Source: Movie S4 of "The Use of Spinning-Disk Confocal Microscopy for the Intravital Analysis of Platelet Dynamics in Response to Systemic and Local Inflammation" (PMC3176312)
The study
The authors film blood vessels in living, anaesthetised mice with a spinning-disk confocal microscope and test ways of labelling platelets, among them an injected fluorescent antibody against the surface protein CD49b.

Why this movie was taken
It is a control for what the antibody labels. The mouse was treated beforehand with anti-thrombocyte serum, an antiserum used to deplete platelets (18 h in the caption, 20 h in the text). The exposed liver is filmed, single panel, 20× objective. Red is PE-conjugated anti-CD49b, which can label platelets (about 3 µm across) and also NK cells (much larger and fainter than platelets). Blue is Alexa Fluor 647-conjugated anti-Gr-1, for neutrophils; the caption does not explain the blue along the elongated structures. The white arrow marks a cell the authors call an NK cell. Scale bar 20 µm. Frame interval not stated; some frames are repeats.

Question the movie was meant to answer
After anti-thrombocyte serum, what does anti-CD49b label in the liver, and how do the labelled objects look and behave over time?

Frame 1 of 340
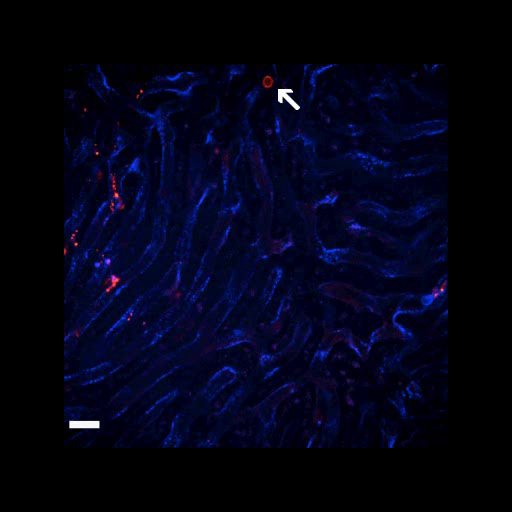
The liver filters portal blood through sinusoids, narrow capillaries whose fenestrated endothelium runs between plates of hepatocytes, here the unlabelled dark bands. Kupffer cells on the sinusoid walls phagocytose antibody-coated particles (PMC2410242), while platelets, neutrophils and NK cells share the lumen. Anti-thrombocyte serum should coat platelets and send them to such macrophages, so this control asks what anti-CD49b still finds once platelets are depleted.

The anti-Gr-1 signal outlines the sinusoid walls as paired, grainy lines. Endothelial Ly6C, which common Gr-1 antibodies also recognise, or antibody uptake by wall cells could explain this. Few compact Gr-1-bright bodies look like possible neutrophils, so neutrophil recruitment appears sparse.

The cell the authors call an NK cell carries CD49b as a speckled rim around a darker centre, as expected for a surface protein, and is about 7–8 µm across, lymphocyte-sized. In mouse liver, NK cells with the CD49b epitope DX5 are described as conventional cells passing through with the blood (PMC7527534). Most sinusoids lack bright CD49b particles, which fits depletion, but there is no untreated comparison here. Depletion also looks incomplete: dots of roughly 2–3 µm line up or cluster in a few sinusoids, some beside or overlapping Gr-1 signal. They could be residual platelets, or platelet remnants held by phagocytes; one frame cannot show whether they are moving or trapped.

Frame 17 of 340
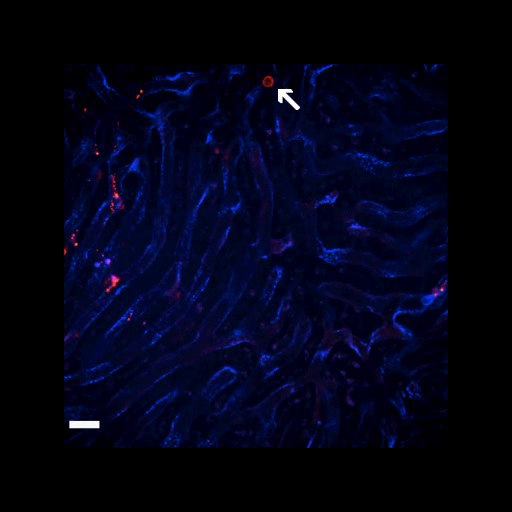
The CD49b-bright particles are held in place rather than carried by the blood. The beaded row and the denser clusters keep the same dots in the same spacing throughout, whereas free platelets would be swept along an open sinusoid. This weakens the idea of freely circulating residual platelets and favours ones stuck to the wall or already taken up by phagocytes. Kupffer cells probably hold some of them, since they clear antibody-coated platelets, but no macrophage marker is present to show it.

The NK cell also stays put and remains round, with CD49b still around its rim and no leading edge or tail, so it is not crawling visibly yet. The compact Gr-1-bright bodies are equally stationary.

Only the faint CD49b-channel haze inside some sinusoids varies, possibly from passing blood cells or plasma antibody, though it is close to noise. With the frame interval unknown and some frames repeated, this stillness may cover only a short time.

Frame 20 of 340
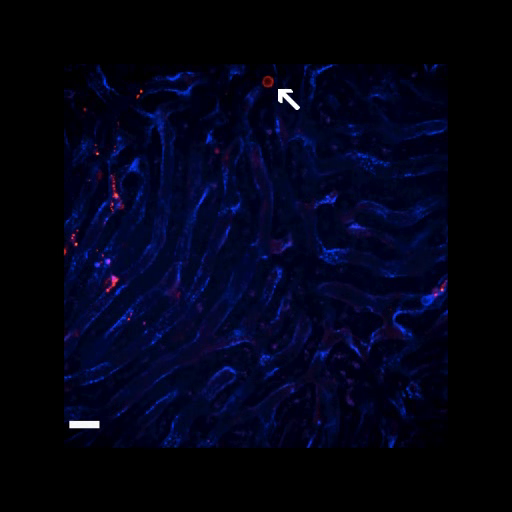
The liver did not visibly change over these three frames. The beaded row of CD49b-labelled particles, the denser clusters and the paired Gr-1-bright bodies beside them all keep their positions and spacing, so none of them is being carried by blood or rolling along the wall at a detectable rate. The NK cell likewise stays round and in place, with CD49b around its rim.

This supports retention of the particles but cannot separate adhesion to endothelium from uptake by a phagocyte, because both would hold them still. No new CD49b-bright particle has clearly arrived, which fits few labelled platelets in circulation, although fast-flowing ones could pass between exposures. The faint CD49b-channel haze in the sinusoids varies only at the level of noise, so it gives no reliable reading of flow. Some frames are repeats, so this interval may hold very little real time.

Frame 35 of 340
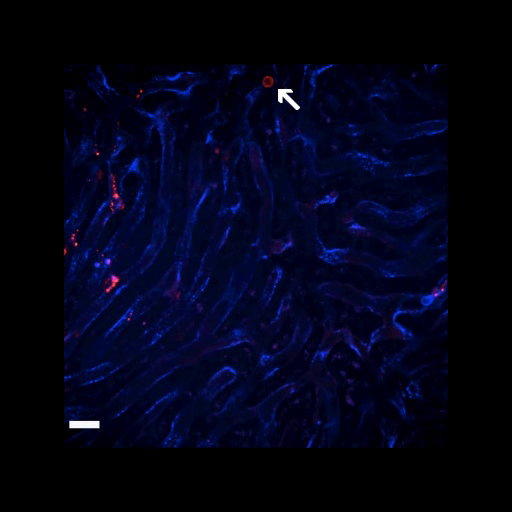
The liver again holds its labelled cells and particles in place. The beaded row of CD49b-positive particles and the denser clusters keep their spacing, and the NK cell remains round and stationary with a closed CD49b rim. That rim is about a fifth dimmer than at the start of this interval, while most separate dots lose only about a twentieth. PE bleaching or a slightly different optical section through the cell could cause this; shedding of CD49b is not needed to explain it. The cell could be resting against the sinusoid wall or arrested there; without a time scale, slow crawling cannot be excluded.

Not all of the faint CD49b-channel signal is passing blood, as I had suggested: several dim, angular patches roughly 10–15 µm across, some at sinusoid branch points, persist throughout. Their size and position would suit Kupffer cells that have taken up antibody or labelled platelet debris, but autofluorescence or nonspecific antibody binding could look the same. The densest particle cluster also still overlaps Gr-1 signal, compatible with one phagocyte holding both antibodies or with platelet material attached to a Gr-1-positive cell. Stillness alone cannot decide between these.

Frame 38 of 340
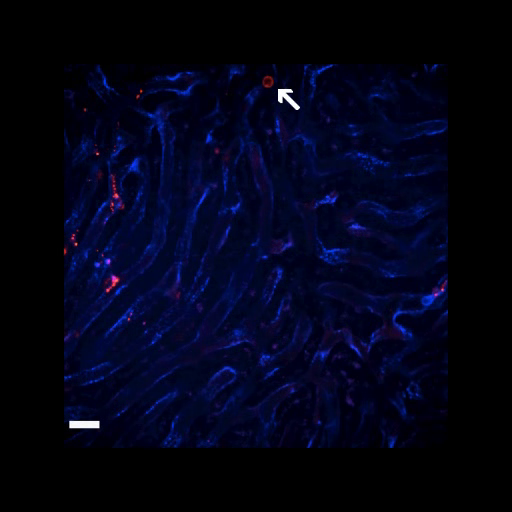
The liver did not visibly change over these three frames. The NK cell stays round and in place with its CD49b rim intact, and the CD49b-bright particles keep their positions, so nothing shows them being released, carried off or joined by new ones.

One pairing stays stable: a rounded Gr-1-positive body of about 8 µm, brighter at its edge, sits in a sinusoid beside a short group of CD49b-bright particles. Its size suits a neutrophil, and the particles could be platelets attached to it, but both could simply be held separately on the same stretch of wall.

I leaned too far towards Kupffer cells for the dim CD49b-channel patches. At one sinusoid junction the signal fills the space between the Gr-1-lined walls, and unbound antibody in plasma would also look constant there even while blood flows. Their persistence therefore does not identify them as cells.

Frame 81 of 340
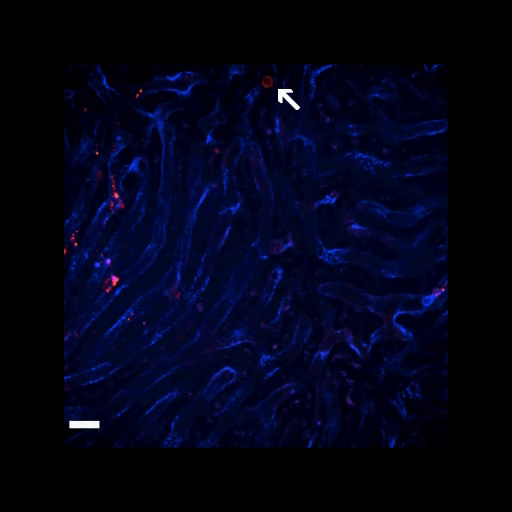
The liver keeps its labelled cells and particles in place, but the CD49b signal fades unevenly while the Gr-1 signal along the sinusoids hardly changes. The NK cell stays round and stationary and loses about a third of its label, with a thinner-looking rim. The separate dots fade much less, by about a tenth on average, and about a third of them do not fade at all. PE bleaching probably contributes, but such unequal loss also needs a small depth or tilt change of the tissue, or real loss of label from the cell; the movie does not show shedding.

The faint CD49b-channel haze in several sinusoids and at their junctions weakens too. Flowing plasma should keep replacing bleached antibody, so this could mean that the optical section has left part of the lumen, that some of the haze is bound, or that free antibody is being cleared; it is too dim to decide.

One elongated CD49b-positive object, roughly 6–9 µm long and about 3 µm wide, appears in the lower part of the tissue in a single exposure and is then gone. It could be a labelled cell or a platelet smeared by flow while passing through a sinusoid, so retained particles may not be the only ones present, but one sighting cannot establish its identity or direction.

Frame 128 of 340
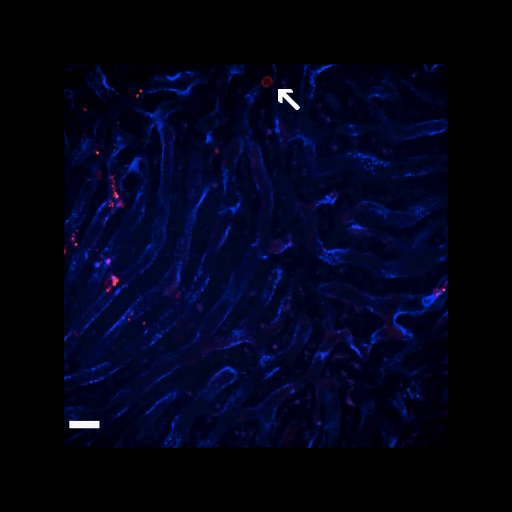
The liver still retains its CD49b-labelled particles, and no particle clearly joins or leaves the beaded row or the clusters. Such stable spacing suits firm adhesion or uptake; a growing thrombus would be expected to recruit more platelets, and none shows here.

The NK cell also stays put and has no protrusion, but its CD49b rim loses most of its contrast, ending only about 10% brighter than the centre. A section sliding from the cell's middle toward its top or bottom would give this, because the membrane is then cut more nearly face-on; internalised antibody could look similar. Any sideways shift is well under a micrometre, so patrolling is not shown.

One sinusoid segment near the centre-top fills with faint CD49b-channel signal in a single exposure and is empty again in the next, while its Gr-1-lined walls stay put. The fill has no rim or particles. Antibody-containing plasma briefly replacing red cells, which exclude antibody, could cause it, though a dim labelled cell passing through is also possible.

Part of the densest cluster sits along the edge of a dim, rounded CD49b-positive outline about 9 µm across. This could be a phagocyte or other leukocyte carrying platelet material, which makes a single-cell host plausible but not proven.

The faint haze elsewhere has not kept fading and looks slightly stronger at one junction, which weakens my earlier suggestion of bound or cleared antibody.

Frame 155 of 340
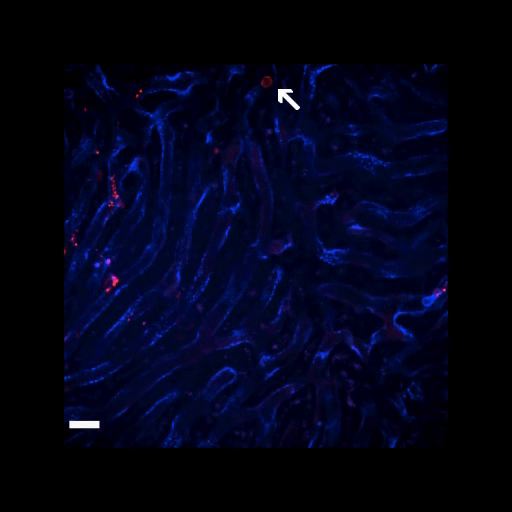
One sinusoid segment near the centre-top fills again with faint CD49b-channel signal, beside a neighbouring sinusoid that already carried it. It is nearly empty for most of this interval, carries only small patches, and fills clearly in the last exposure, much as it did briefly before. The signal is diffuse and spans the width between Gr-1-lined walls, with no rim or particles, so plasma carrying unbound antibody fits better than an arriving NK cell or platelet. The local plasma share of the lumen may vary, since red cells exclude antibody and sinusoidal flow is known to differ from vessel to vessel. A small tilt or depth change could also bring that lumen into focus, so changed perfusion remains a guess.

The CD49b-bright beaded row stays in its place but dims by about a fifth, and the lower dots of its group look differently arranged from about the middle of the interval. Few other dots change as much, so a tilt that cuts this group at another level is more likely than particles moving or detaching. The NK cell stays in place and becomes slightly oval. Its CD49b rim is still only weakly brighter than the centre and looks patchier, which is too small a change to call receptor clustering or the start of crawling.

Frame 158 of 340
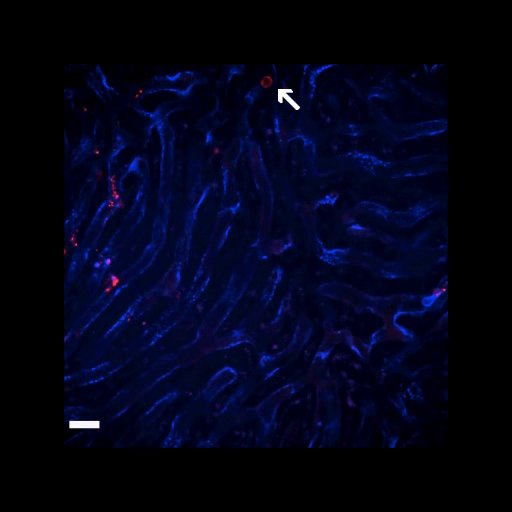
The faint CD49b-channel signal in the sinusoid segment near the centre-top largely disappears from one exposure to the next, while the neighbouring sinusoid keeps most of its own. This lumen has filled and emptied before, and its Gr-1-lined walls stay in place and about as sharp, so local turnover of the contents fits: plasma carrying unbound antibody may have been replaced by red cells, or a dim labelled cell may have moved on. The signal had no rim or particles, so I favour plasma, but only as a guess. The gain was again temporary and does not show a lasting change in perfusion.

Over the same step the NK cell's CD49b becomes about a fifth brighter and its rim stands out from the darker centre again. Receptor traffic would not be expected to do this within one exposure, so the optical section probably lies nearer the cell's middle, or the cell has rocked slightly. Label had therefore not been lost or taken inside to the extent its earlier dimming could suggest, and a small depth change remains a possible part of the lumen's fading too.

The beaded row and clusters of CD49b-bright particles keep their positions, as do the compact Gr-1-bright bodies beside them.

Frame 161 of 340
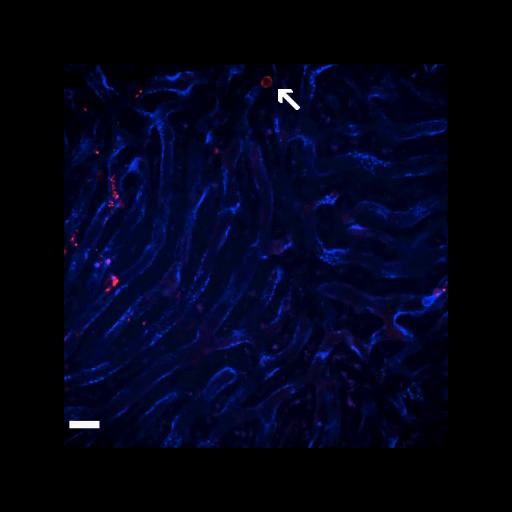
Nothing can be learned about movement here, because these frames repeat a single exposure of the liver. The stillness of the NK cell, the CD49b-bright particles and the emptied sinusoid segment is therefore no new evidence that they are held.

The scene itself helps with the unexplained Gr-1 signal. Where a sinusoid wall seems to be seen face-on, the wall cells carry Gr-1 as patches of separate puncta, and these lie where they lay in earlier exposures. They therefore belong to fixed cells rather than to passing neutrophils. Both liver sinusoidal endothelium and Kupffer cells are known to take up soluble immune complexes (PMC2410242), so the puncta could be endocytic vesicles, but clustered surface Ly6C, which is reported in the vasculature of all mouse tissues examined in one study (PMC8744623), would look similar at this resolution. One patch has a dim CD49b-positive spot at its edge, compatible with uptake of both antibodies by one cell, though simple adjacency is equally possible.

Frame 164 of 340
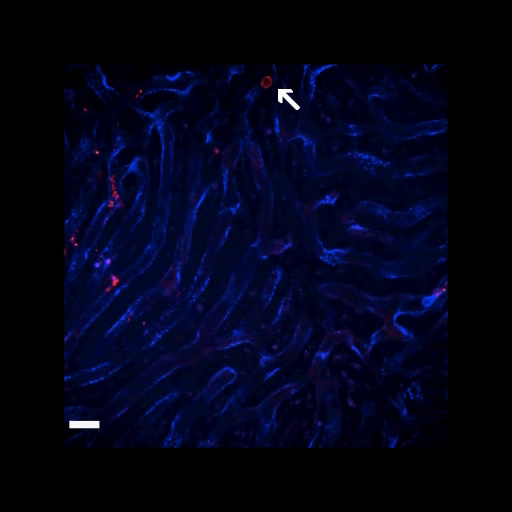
The liver still holds its labelled cells and particles in place, and the dim CD49b-channel signal changes mainly at one left-central sinusoid junction, which becomes clearly fuller while its Gr-1-lined walls stay unchanged. The segment near the centre-top that had emptied shows at most a trace. Because that segment has already filled and emptied more than once without a rim or particles, a single dim labelled cell moving through is less likely than a varying mix of antibody-containing plasma and antibody-excluding red cells, but this does not measure flow.

The labelled structures change brightness in opposite directions over this single new exposure. The NK cell gains about a tenth and two lone particles gain about a fifth, while the densest cluster dims slightly. Bleaching cannot brighten them, so a small depth or tilt change of the tissue probably contributes, and intensity alone should not be read as gain or loss of platelets.

The NK cell is still slightly oval, with its CD49b rim closed. It has no protrusion and has not left its place, so slight deformation or tissue motion is as likely as the start of crawling. The beaded row and clusters neither gain nor lose a clear particle.

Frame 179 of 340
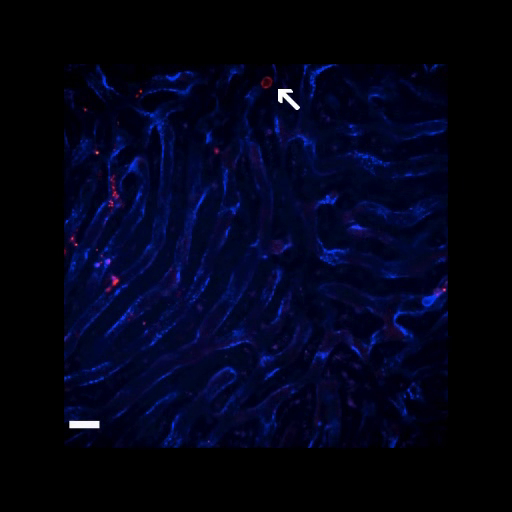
A CD49b-bright object passes through a sinusoid in the lower-central tissue, near where it joins another, so blood there is probably still carrying labelled material. It appears as a slightly curved streak about 25–30 µm long and only 2–3 µm wide, following the lumen, in one exposure only, and is absent from the exposures before and after. Its constant shape while visible is that exposure repeated, not a pause. A platelet-sized object smeared by flow fits its narrow width and brightness better than an NK cell, but a labelled fragment or thin aggregate is possible. Its direction cannot be read. With the similar brief object seen earlier, this supports a few circulating platelets escaping depletion.

The faint CD49b-channel signal also falls in a patch between the left-central sinusoids and in a lower-right sinusoid.

The NK cell and the retained particles stay in place, but some particles brighten, one by nearly a half, while dots beside the beaded row and in the densest cluster fade. Opposite changes at fixed positions fit a further small change of depth or tilt better than particles arriving or leaving.

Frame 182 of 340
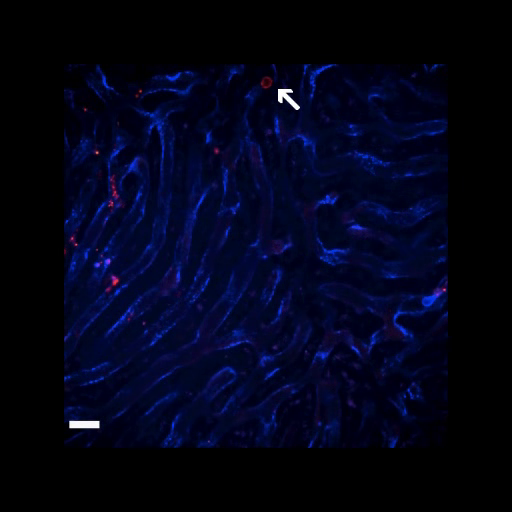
The liver stays almost unchanged, with its CD49b-labelled cells and particles still held in place. The NK cell, slightly oval before, is round again with a closed rim and no net displacement, so its earlier deformation was not the start of crawling. Faint CD49b-channel signal fills a little more of one left-central sinusoid junction, again without a rim or particles. A shifting mix of plasma antibody and red cells remains the likeliest cause, though the change is close to noise. No new streak crosses a sinusoid.

My reading of the compact Gr-1-bright bodies as possible neutrophils was too generous for two of them: the pair on the left, which also carries CD49b signal, is only about 3–4 µm across, too small for a whole neutrophil in section. Phagocyte compartments holding both antibodies, or cell fragments, would fit better. The rounded body of about 8 µm near the right edge remains a better neutrophil candidate.

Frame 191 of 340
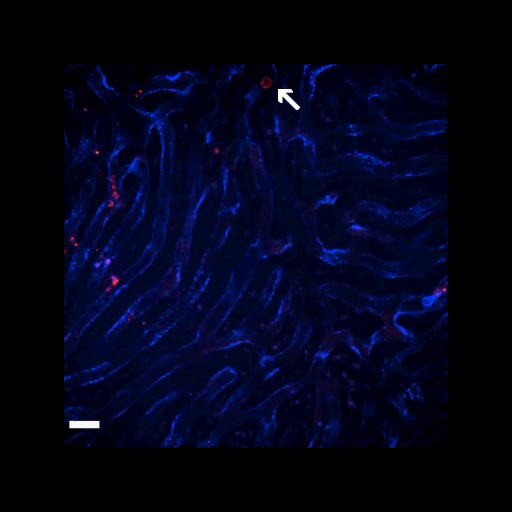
The liver did not visibly change beyond small fluctuations over this single new exposure: it still holds the CD49b-bright particles in the same rows and clusters, and the compact Gr-1-bright bodies keep their places. No new streak crosses a sinusoid, so any labelled platelets still circulating remain rare or pass between exposures.

The NK cell is also stationary and has no protrusion. Its CD49b is about a tenth dimmer, but the rim stands out from the centre as much as before, so there is no sign that the antibody is moving inside.

The left-central sinusoid junction that I described as filling loses some of its faint CD49b-channel signal again, while a sinusoid segment just next to it gains some. The earlier gain was therefore a passing fluctuation. Varying proportions of plasma antibody and red cells in neighbouring segments could explain this, but the changes are only a few times the noise and do not give a flow direction.

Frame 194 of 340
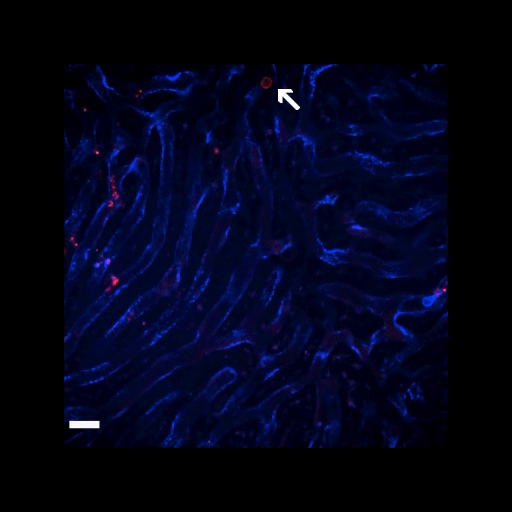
The liver did not visibly change beyond small fluctuations. The NK cell stays round and in place, and its CD49b rim keeps the same contrast to the darker centre, as expected for label that remains at the cell surface.

The beaded row, the clusters and the small pair carrying both antibodies keep their spacing. A lone CD49b-positive body of about 3–4 µm, away from these groups, is just as still. Retention therefore does not depend on aggregation: a single platelet could adhere to the wall or be held by a phagocyte, although a fragment would look the same.

The left-central sinusoid segment that had just gained faint luminal CD49b-channel signal loses it again while its Gr-1-lined walls stay put. Passing red cells displacing plasma antibody could do this, but the change is near noise.

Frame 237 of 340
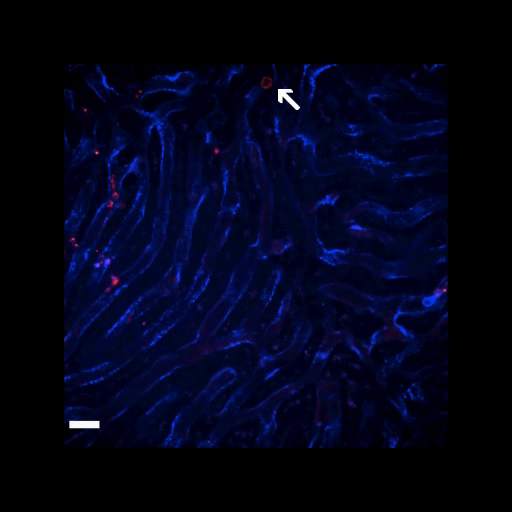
The liver still holds its CD49b-labelled particles: the beaded row, the clusters and the lone bodies keep their places, with no clear loss or recruitment, so retention persists through the longest stretch since the early frames.

The NK cell is also stationary. By the end its CD49b forms a thinner, slightly oval ring around a darker centre, with no protrusion. A section nearer the cell's middle would give this, fitting surface label rather than internalised antibody.

The sinusoids toward the right support a small depth or tilt change. A few faint Gr-1-lined walls become clearer, and a lower-right patch of puncta becomes more line-like, as a curved wall would when cut at another level. This strengthens the reading that the Gr-1 puncta belong to sinusoid walls. It also means the weaker CD49b-channel haze in a lower-right sinusoid need not reflect altered blood content. No new streak is visible.

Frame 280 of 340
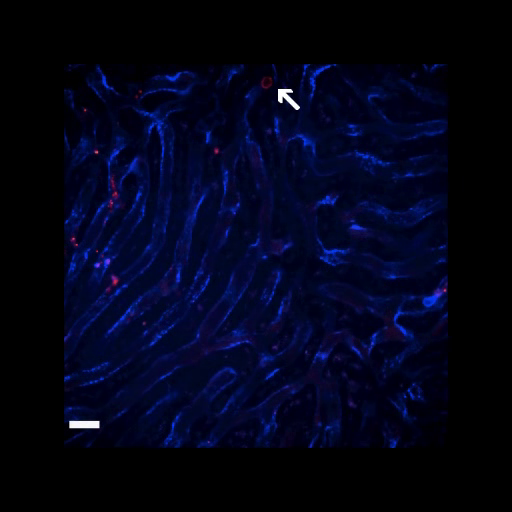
The liver still retains its CD49b-bright particles: the beaded row, the clusters and the lone bodies keep their places, with no clear recruitment, release or passing streak. The NK cell also stays put, its ring slightly dimmer but closed and without a protrusion. Over this span it behaves as an arrested or resting cell rather than a patrolling one, though the missing time scale still limits that reading.

The faint CD49b-channel signal at the lower-right sinusoid junction stays level, so blood content there gives no sign of changing, and small variations in neighbouring lumens do not rise clearly above noise. A small CD49b-positive dot on a left-central sinusoid wall becomes easier to see, but it strengthens gradually together with the Gr-1 signal of that wall. That fits a wall coming into focus rather than a platelet arriving from the blood.

The rounded Gr-1-bright body near the right edge shows its darker centre only intermittently and tapers toward the adjoining CD49b-positive particles. A neutrophil attached to the wall could look like this, but so could a wall phagocyte, so my neutrophil reading remains tentative.

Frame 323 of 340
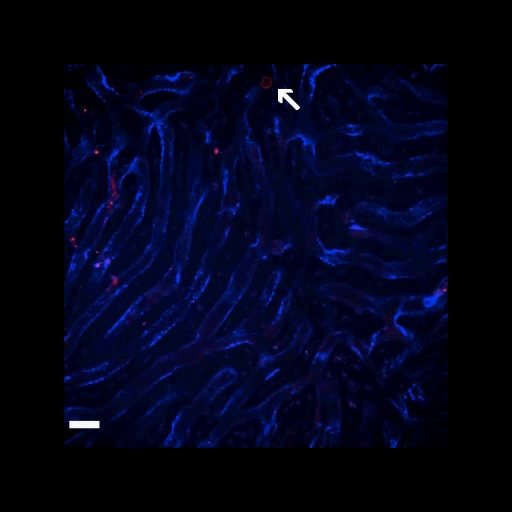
The liver still retains its CD49b-labelled material, but that material no longer changes evenly. The densest cluster loses its bright core from about the middle of this interval and ends as a smoother patch about a third dimmer, with its overlapping Gr-1 signal weaker too. The upper dots of the beaded row blur into a streak, while two lone particles and one of the small pair carrying both antibodies brighten by about a quarter. PE bleaching can dim but not brighten, so a slow change of depth or tilt probably adds to it. Slow digestion or detachment of platelet material could also dim one cluster, but no particle is seen leaving.

The NK cell remains round and stationary. Its CD49b ring is thinner and dimmer but closed, so label still sits at the cell surface and crawling is still not shown.

Faint CD49b-channel signal brightens at the central sinusoid junction in one exposure and then falls, while the Gr-1-lined walls hold their positions. This again fits changing lumen contents, perhaps antibody-containing plasma alternating with red cells, without showing flow direction.

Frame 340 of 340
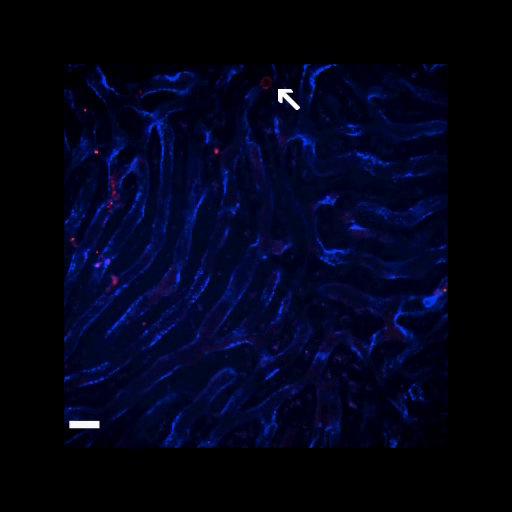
The liver ends the movie with its CD49b-labelled material still retained. The clusters and the lone particles keep their places, and the beaded row persists mostly as a blurred streak, with no clear arrival or loss. The densest cluster regains about a fifth of its brightness, which weakens my suggestion of ongoing digestion or detachment and favours small depth changes plus bleaching.

One left-central sinusoid segment fills with faint CD49b-channel signal only in the last exposure, over about 20–25 µm of lumen and without a rim or particles. Plasma antibody replacing red cells is still the likeliest cause, and the same place has filled and emptied before.

The NK cell remains round and in place, its thin CD49b ring closed. Overall, after anti-thrombocyte serum the antibody marks this lymphocyte-sized cell and a limited set of held, platelet-sized particles, with only two brief objects suggesting circulating platelets. That fits strong but incomplete depletion, though without an untreated liver or platelet-specific marker in this movie the particles' identity stays open.

